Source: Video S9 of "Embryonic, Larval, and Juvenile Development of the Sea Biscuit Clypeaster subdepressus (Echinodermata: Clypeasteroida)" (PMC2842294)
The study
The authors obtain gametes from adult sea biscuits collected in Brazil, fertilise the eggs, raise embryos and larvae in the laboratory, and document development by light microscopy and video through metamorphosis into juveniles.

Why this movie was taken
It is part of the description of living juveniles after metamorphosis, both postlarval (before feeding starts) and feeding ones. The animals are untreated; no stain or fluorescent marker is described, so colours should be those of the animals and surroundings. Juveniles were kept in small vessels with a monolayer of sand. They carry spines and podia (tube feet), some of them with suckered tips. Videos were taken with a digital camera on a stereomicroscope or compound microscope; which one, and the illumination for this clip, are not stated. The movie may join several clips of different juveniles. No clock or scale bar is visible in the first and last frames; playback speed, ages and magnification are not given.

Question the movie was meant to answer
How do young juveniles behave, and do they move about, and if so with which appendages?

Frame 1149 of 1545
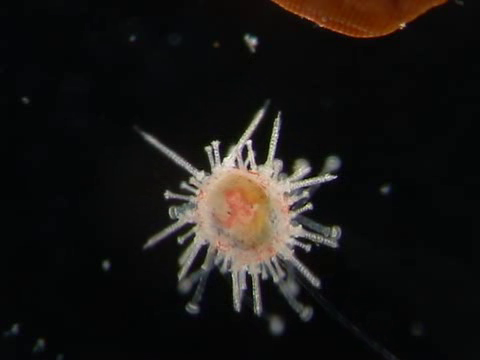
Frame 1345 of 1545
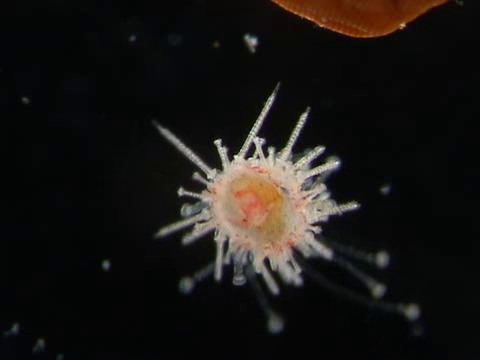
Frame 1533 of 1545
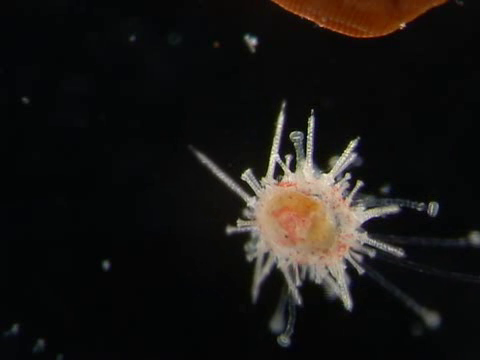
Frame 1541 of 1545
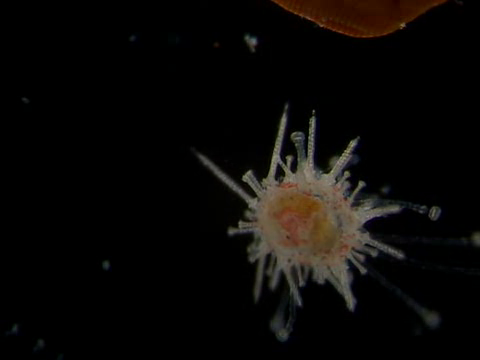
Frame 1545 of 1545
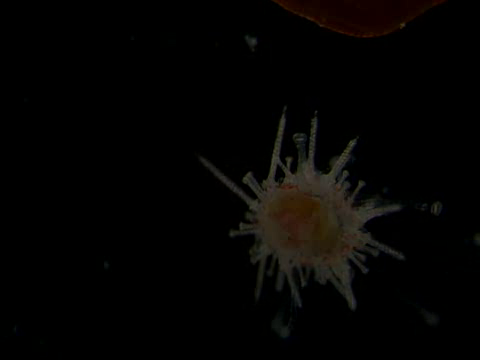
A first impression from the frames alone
Neighbouring spines seem to part before a podium rises between them, and to close when it is withdrawn. The two long upper spines are close together at 1149, apart at 1193, and a ringed disc stands between them at 1237 and 1281. They converge again at 1325 with no disc visible. The gap is wide again by 1369 and 1413, and the disc stands clearly between them at 1457 and later. Twice the spines appear to open before the podium extends. This would give a role to spine swings that I had left unexplained: clearing space for podia, or responding to them. The link between the two is inferred. Projection, uncertain spine identity and few cycles weaken it, and from about 1501 the disc stays up although a spine lies close beside it.

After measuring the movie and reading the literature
Spines do not consistently part for tube feet
In one young sea biscuit, two neighbouring spines swung apart shortly before a tube foot appeared between them in 2 of 3 openings, but in the third the tube foot was already fully extended while the spines were closed, so the movie does not show that spines clear the way for tube feet.

The claim is that two neighbouring spines of a walking sea-biscuit juvenile part before a tube foot rises between them, and close when it withdraws. The tests it needs come out mixed or cannot be run. Opening leads in 2 of 3 openings, withdrawal accompanies 2 of 4 closings, and touching a podium is impossible in a movie. Videos S8 and S10 did not allow the comparison.

The movements are real. I tracked both spines from frame 955 to 1536 and checked the overlays. The spines converge at about 1150 with no disc between them; the gap passes half its rise at 1189, podium height at 1207. They converge again at about 1315 as the podium sinks, with half-rise times of 1363 and 1378. From 1149 to 1400 the correlation reaches 0.81 with the gap leading by 21 frames, and this survives a null that also chooses its lag. At the same lag, every sliding window is positive, 0.31 to 0.92. These results go against my reading and keep some timing relation open.

The rule nevertheless fails. At 1009-1027 the podium is already extended, its disc over the right spine, while the spines converge by about 20 degrees. The spine swings off only afterwards, and the podium does not lengthen. At the end, the gap closes from 53 to about -5 degrees round a standing podium (zero-lag r -0.97). Over the whole clip no lag from 0 to 60 frames gives more than -0.12. In the favourable window the spine beside the podium does not predict it (0.39, p = 0.81). The relation is carried by the other spine, and the gap on that spine's far side gives -0.75, which fits a shared drive at least as well as local clearing.

Geometry adds bias (inference): podia lie at other depths than the spines, so they need no gap, and a closing gap hides them. My height measure under-read in this way at about 1018-1030, and more than one podium uses the gap.

Seen: swings, discs, their order. Untested: cause, mechanism, other pairs and animals. I favour spine and podium movement without fixed local dependence (about 60%), then a shared locomotor drive (22%), clearing (10%) and pushing (8%).

The source paper credits type II podia with locomotion; the passages read and Figs 11, 14 and 15 do not address spine-podium timing. The other urchin papers opened treat these appendages at whole-animal level. The link is over-read; interest is low.

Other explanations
1. Spines part to clear space for podia (the finding's reading), about 10%. For: 2 of 3 openings lead by 15-18 frames and the lagged correlations. Against: 1 of 3 openings follows the podium; spines close round a standing podium at 1480-1536; B, the spine beside the podium, does not predict it. The decisive test, probing the podium, cannot be run here.

2. Shared locomotor drive or body turn moves several spines and the podia together, about 22%. For: the 1149-1400 relation is carried by A, and C, beyond A, gives a similar figure (-0.77 at lag 3, though p = 0.15). Against: body speed is unrelated to the rate of gap change (r = 0.01), and signs differ between windows.

3. A standing podium pushes or triggers a spine, about 8%. For: B swings off the overlapping disc at 1030-1045. Against: the disc lay over B for at least 18 frames first, and at 1480-1536 B moves toward the podium.

Editing artefact: not the cause; fixed background particles and continuous motion at 1180-1186 and 1399-1405. The kymograph steps near there were not explained.

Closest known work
Nearest: PMC2842294 (opened), the source paper: same movie, reports podial locomotion, no spine-podium timing.
PMC10323246 (opened, passages): righting in adult Strongylocentrotus requires coordinated tube feet and spines; whole-animal, no neighbour timing.
PMC10381433 (opened, passages): spines and tube feet of Paracentrotus both increase movement after chemical stimuli; resting animals show slow oscillations of a few spines; no local coupling measured.
PMC6972954 (opened, passages): juvenile locomotion by primary podia in Hemicentrotus; no spine timing in the passages read.
PMC13416744 (opened, passages): not relevant to movement.
Left as new: nothing established, only a 2-of-3 timing coincidence in one animal. Classic work on urchin spine reflexes was not reached.

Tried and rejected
A polar kymograph showed whole-pattern steps at about 1183 and 1402; replaced by direct line tracking. Spine D's track starts with its base inside the body and carries no weight. Projected base separation correlates strongly with H (-0.84), but the tracked base can slide along the spine and H is measured from the base line, so it is not interpreted. H under-reads when a disc overlaps a spine, so key cases were judged from frames. My first draft contrasted C's zero-lag correlation (-0.77) with the gap's (0.43); with equal freedom of lag the gap reaches 0.81 and C -0.77, so that is no longer offered as a refutation.

